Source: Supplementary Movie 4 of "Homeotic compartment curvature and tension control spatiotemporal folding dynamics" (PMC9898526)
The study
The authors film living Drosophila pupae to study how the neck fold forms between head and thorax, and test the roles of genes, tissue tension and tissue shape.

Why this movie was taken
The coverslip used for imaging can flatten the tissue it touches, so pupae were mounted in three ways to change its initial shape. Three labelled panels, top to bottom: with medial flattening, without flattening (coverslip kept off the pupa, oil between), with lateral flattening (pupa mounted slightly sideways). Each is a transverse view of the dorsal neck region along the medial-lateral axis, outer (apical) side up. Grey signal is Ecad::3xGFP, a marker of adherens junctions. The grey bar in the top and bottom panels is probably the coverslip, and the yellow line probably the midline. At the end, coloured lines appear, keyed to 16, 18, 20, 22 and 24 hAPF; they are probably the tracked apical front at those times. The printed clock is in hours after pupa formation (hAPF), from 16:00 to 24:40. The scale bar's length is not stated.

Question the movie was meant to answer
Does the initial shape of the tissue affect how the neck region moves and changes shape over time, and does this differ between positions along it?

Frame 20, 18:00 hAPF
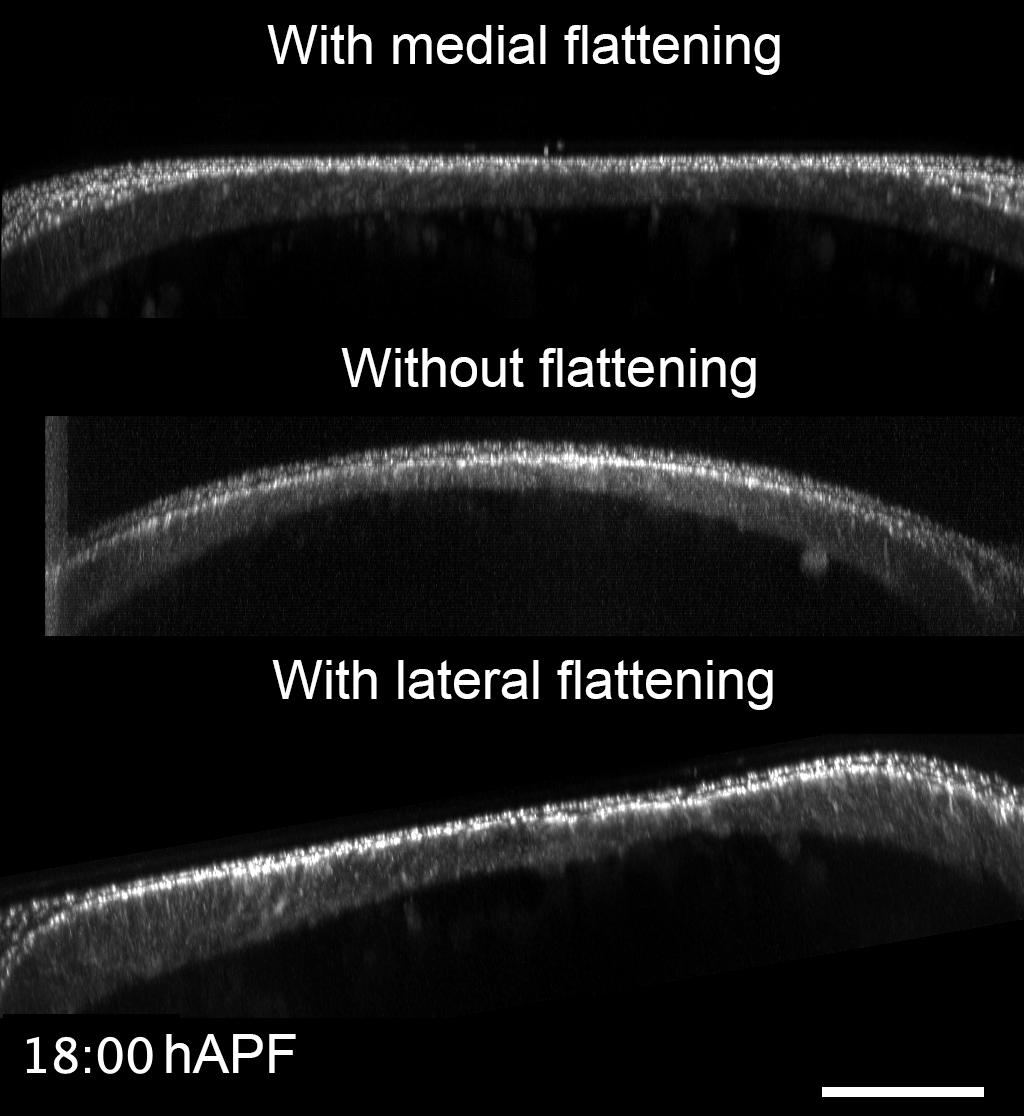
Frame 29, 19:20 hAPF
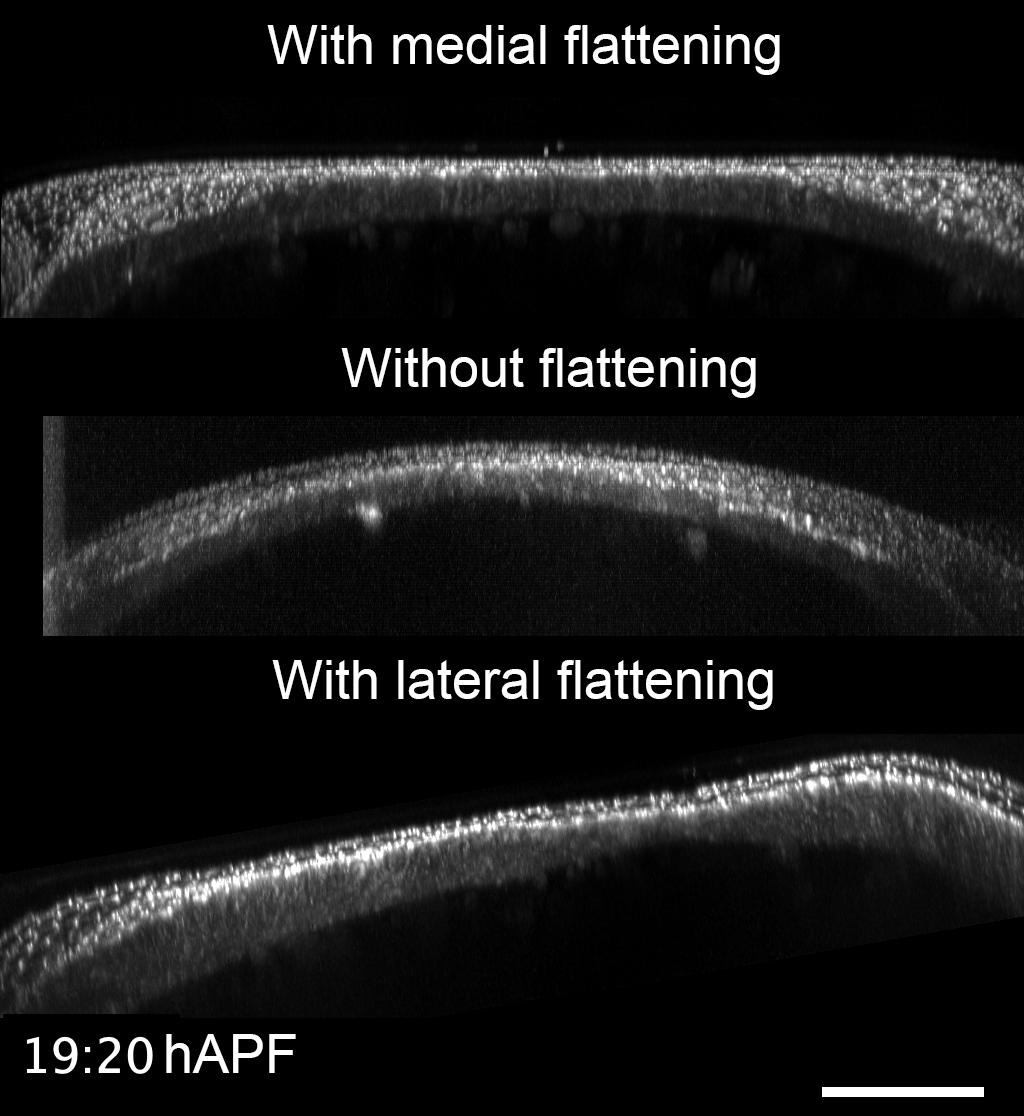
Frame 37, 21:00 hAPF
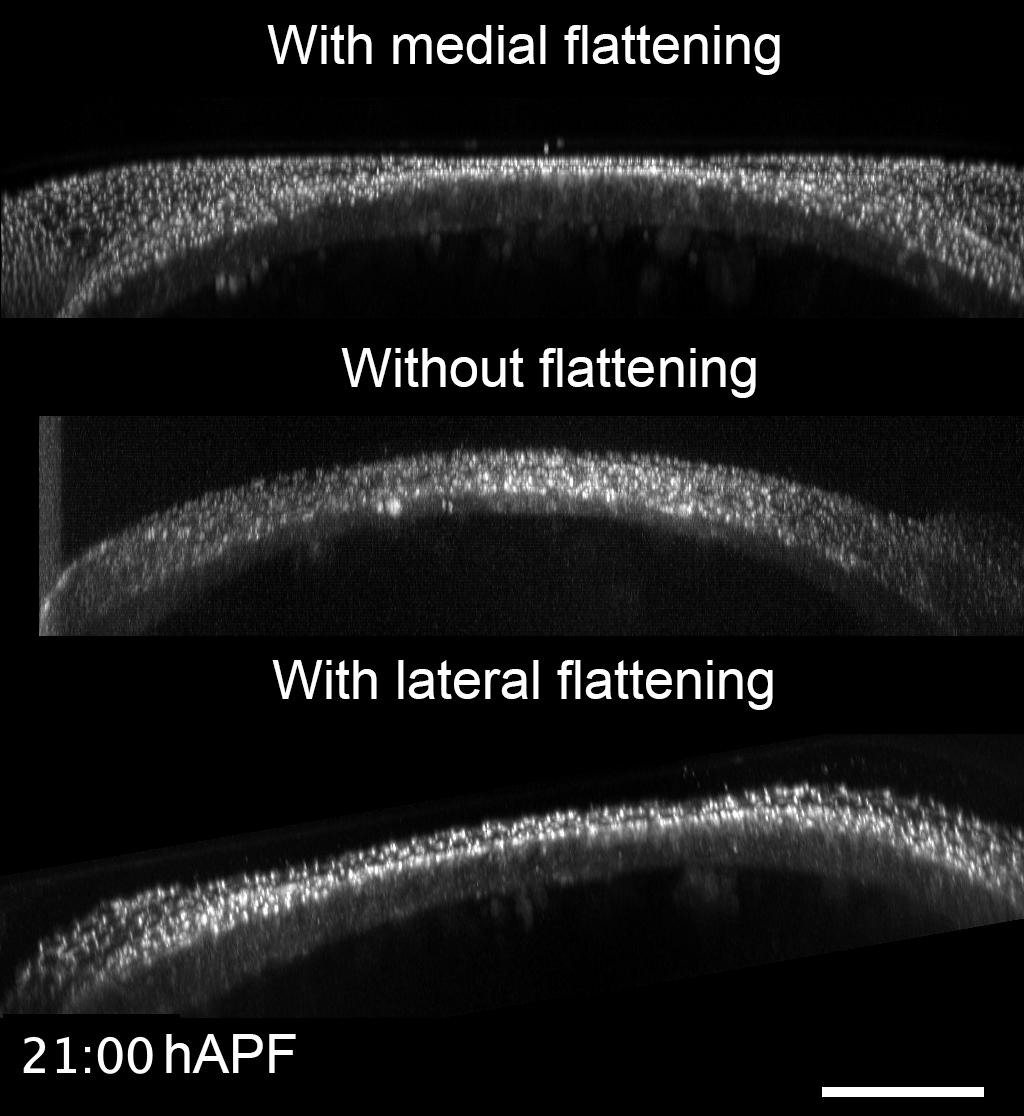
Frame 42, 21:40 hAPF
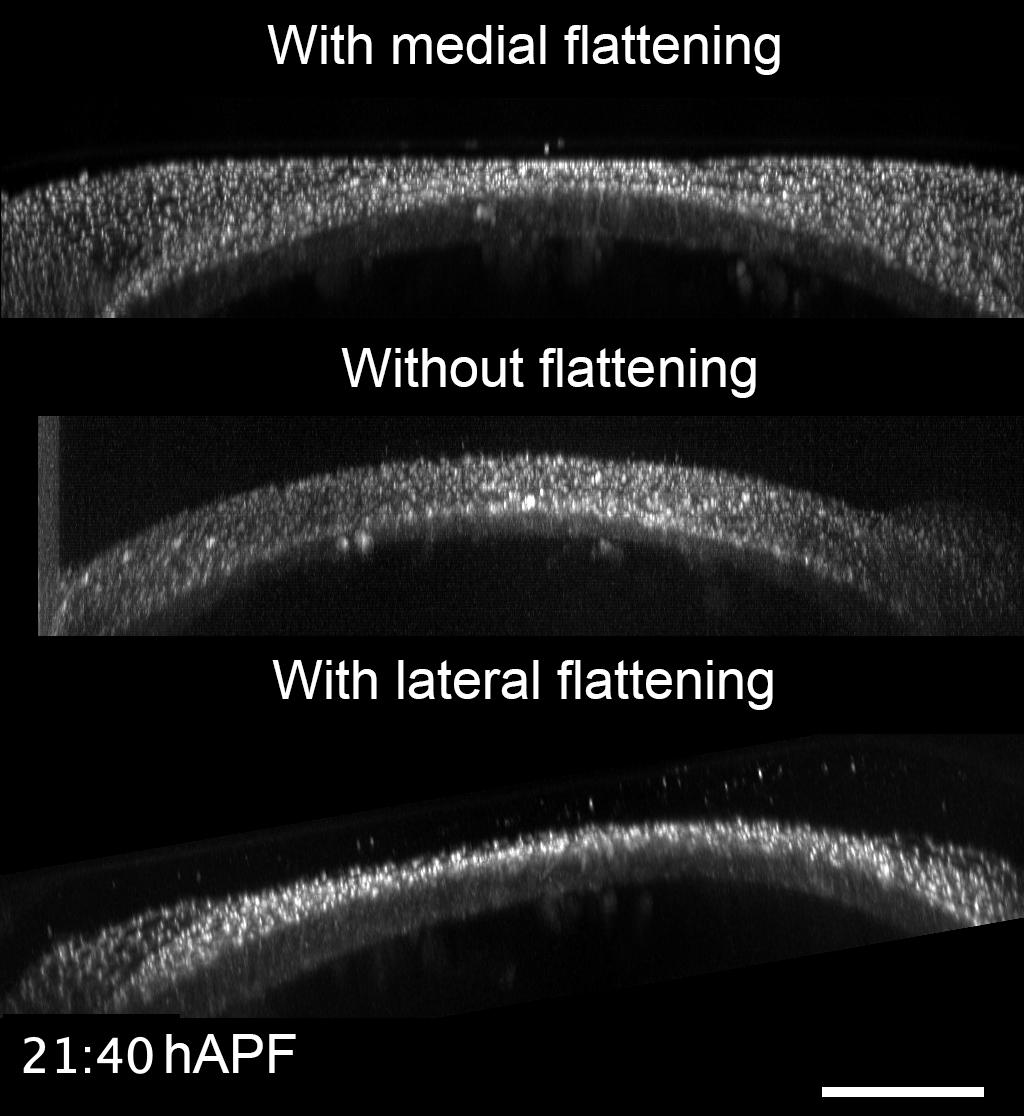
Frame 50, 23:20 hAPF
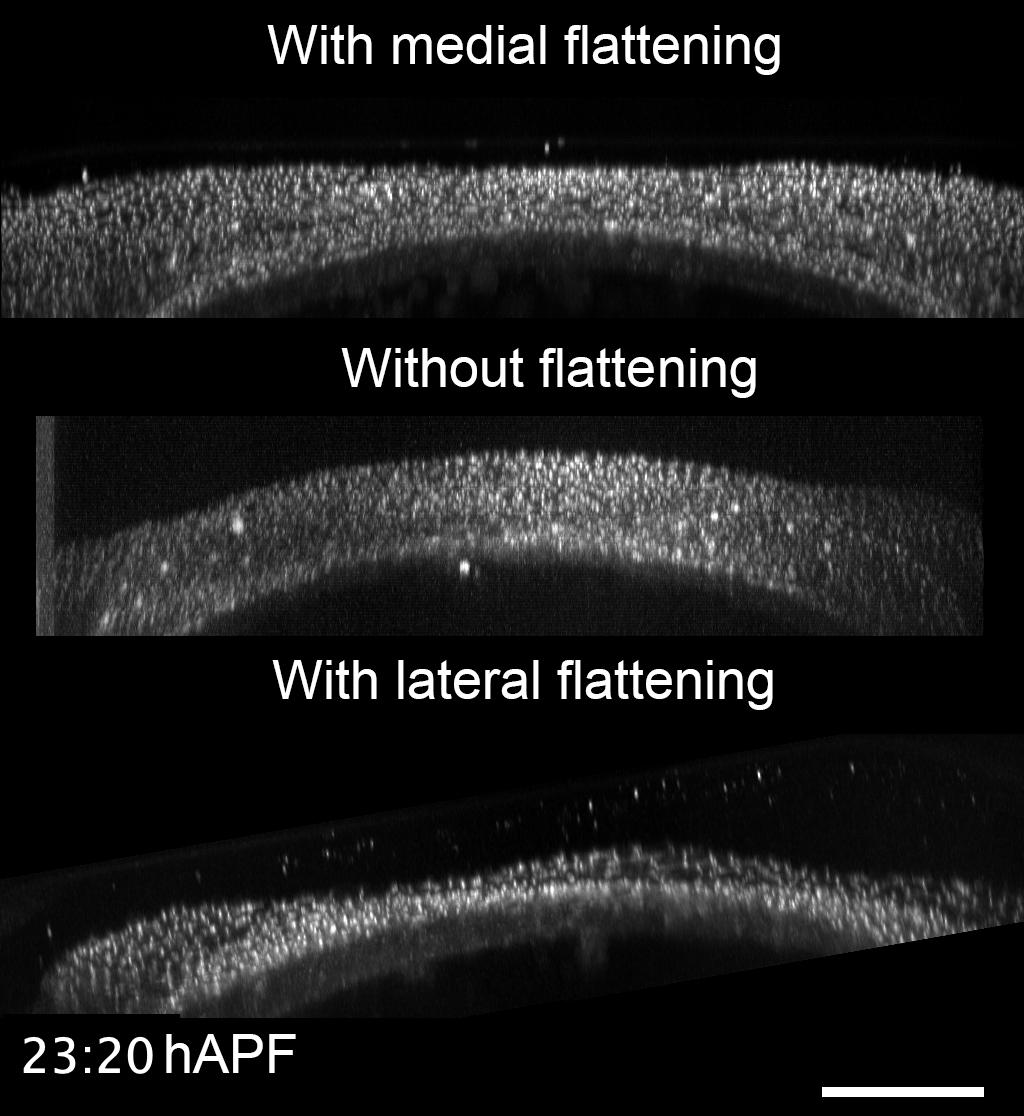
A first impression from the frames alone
A flat midline at 20 hAPF sinks almost as fast over the next two hours as an already arched one. Seen in the traces, measured by eye: from 20 to 22 hAPF the medially flattened midline sinks only slightly less than the unflattened midline, although its 20 hAPF profile is still straight in the centre. From 22 to 24 hAPF the two are nearly equal, and both move farther in each successive interval. Inference: developmental age (contractility or loosening attachment) may set midline speed more than local curvature at the start of each interval, with curvature mainly setting the onset. Alternatively, the bent flanks may make the centre curve soon after 20 hAPF.

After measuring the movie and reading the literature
Flat neck centre lags, curves, then catches up
In the one flattened fly pupa filmed, the flat neck centre lags behind an unflattened neck and catches up as it becomes curved, which the authors already report for about ten pupae per mount; how large the lag is at 20-22 h depends on a 20 minute uncertainty in the movie clock.

The test that would settle this, regressing speed on curvature and age in every frame and several pupae, could not be run: only one pupa per mount is filmed, and curvature measured from single images was too noisy. What follows is depth in one pair, plus the authors' cohort.

The finding says that a neck centre still flat at 20 hAPF sinks almost as fast over the next two hours as an arched one, so age rather than curvature might set its speed. The traces do say so: 9.4 against 12.1 µm from 20 to 22 hAPF, then 14.7 µm each.

The images leave the 20-22 figure uncertain. With evenly spaced images the tissue edge sinks 4.9 against 12.4 µm, a ratio of 0.40, with the flat centre nearly still in the first hour. But the same pupa appears in Movies 1 and 5, whose clocks disagree with Movie 4's by about 20 minutes in opposite directions; both put 140 minutes between the images labelled 20:00 and 22:00. Movie 1's clock keeps the ratio at 0.40, Movie 4's labelled images give 0.59, Movie 5's clock 0.75. Near parity therefore depends on a 20 minute alignment.

The cohort answers the question, and it is published. Speeds differ strongly between mounts from about 19 to 23 hAPF and meet near 23.5 (Fig 6c). Read by eye, the displacement ratio is 0.39 for 20-22 and 0.80 for 22-24; curvature times recoil predicts 0.48 and 0.93. Supplementary Fig 11 shows the flattened midline gaining curvature and speed together, as curvature spreads from the flanks. Age matters because speed per unit curvature rises with it (Fig 5b). So both the age factor and the bending-flanks alternative are in the paper; "curvature sets only the onset" is not supported.

Several measurements fit a strictly local law poorly. In this pair the flattened centre at 22-24 moves as far by traces, and farther by pixels (17.3 against 14.2 µm), though less curved. Movie 5's severed flat centre barely moves from 20 to 22 (1.0 µm) but sank 4.3 µm from 18 to 20, more than the intact control. Severed flat tissue also speeds up near 24 hAPF (Fig 7c). A pull from neighbouring tissue or timing error could contribute; neither is tested here.

I would not pursue the finding. The clock mismatch is worth knowing for anyone measuring these movies.

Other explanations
1. Age sets midline speed and curvature only sets onset. For: speed per unit curvature rises with age (Fig 5b), recoil rises 16-22 hAPF (Supp 11a); in this pair speeds are equal or higher at 22-24 despite lower curvature; Movie 5's clock gives 0.75 at 20-22. Against: cohort speeds differ by mount at p<0.01 from about 19 to 23 hAPF (Fig 6c), well after onset; the severed flat centre moves 1.0 µm over 20-22 at matched age (1 pupa). About 7% as the main control; as one factor of the product it is published.

2. Loosening from the cuticle sets the timing. For: would free the flat centre late; not tested here. Against: Supplementary Note argues from continuity of the speed relation. About 4%.

3. Clock and tracing error makes the 0.78 figure. For: even-spaced pixel ratio 0.40, Movie 1's clock 0.40, cohort 0.39, displaced 22 hAPF trace. Against: Movie 4's own clock images give 0.59 and Movie 5's clock 0.75; the true age of the pupa is unknown. About 55%; compatible with the main explanation.

4. Non-local pull from the bent flanks moves the centre before or beyond what its own curvature predicts. For: items (a) and (b) against the local law; the paper says a flat region can deepen if coupled to a curved one. Against: cohort ratios fall below, not above, the local prediction. About 11% as main reason for the late catch-up.

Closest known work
PMC9898526 (source; opened): the same comparison with about 10 flattened and 11 unflattened pupae, including the first reader's alternative that the bent flanks make the centre curve. It differs in showing a clear cohort lag at 20-22 that this pair's traces understate. Left as new: nothing biological; only that the printed clocks of Movies 1, 4 and 5 disagree by 20-40 min for the same images.
PMC4510701 (opened, passages only): in gaps in cultured epithelia, edge speed depends on edge curvature through a contractile cable, and flat edges do not advance when crawling is blocked. Same curvature-and-tension idea; different tissue, no age factor.
PMC6218478, PMC5964650 (abstract openings only): other Drosophila folds; no test of curvature against age.

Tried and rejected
Not possible: regression of 20-min speed on curvature and age (curvature from automatic segmentation too noisy); independent pupae (only one per mount on film); recoil at matched ages (no such movie data; the paper's Supp 11a used instead).
Redone: first Movie 5 measurement used a wrongly detected scale bar (corrected).
Sensitivity: moving the midline does not alter the trace result. Shifting the flattened pupa's images by -40, -20, 0, +20, +40 min gives 20-22 pixel ratios 0.31, 0.40, 0.40, 0.75, 0.98, so the size of the lag is not fixed by this movie.
Withdrawn: the unqualified statement that the flat centre stays still from 20 to 21; by Movie 5's clock it sinks about 3.4 µm in that hour.

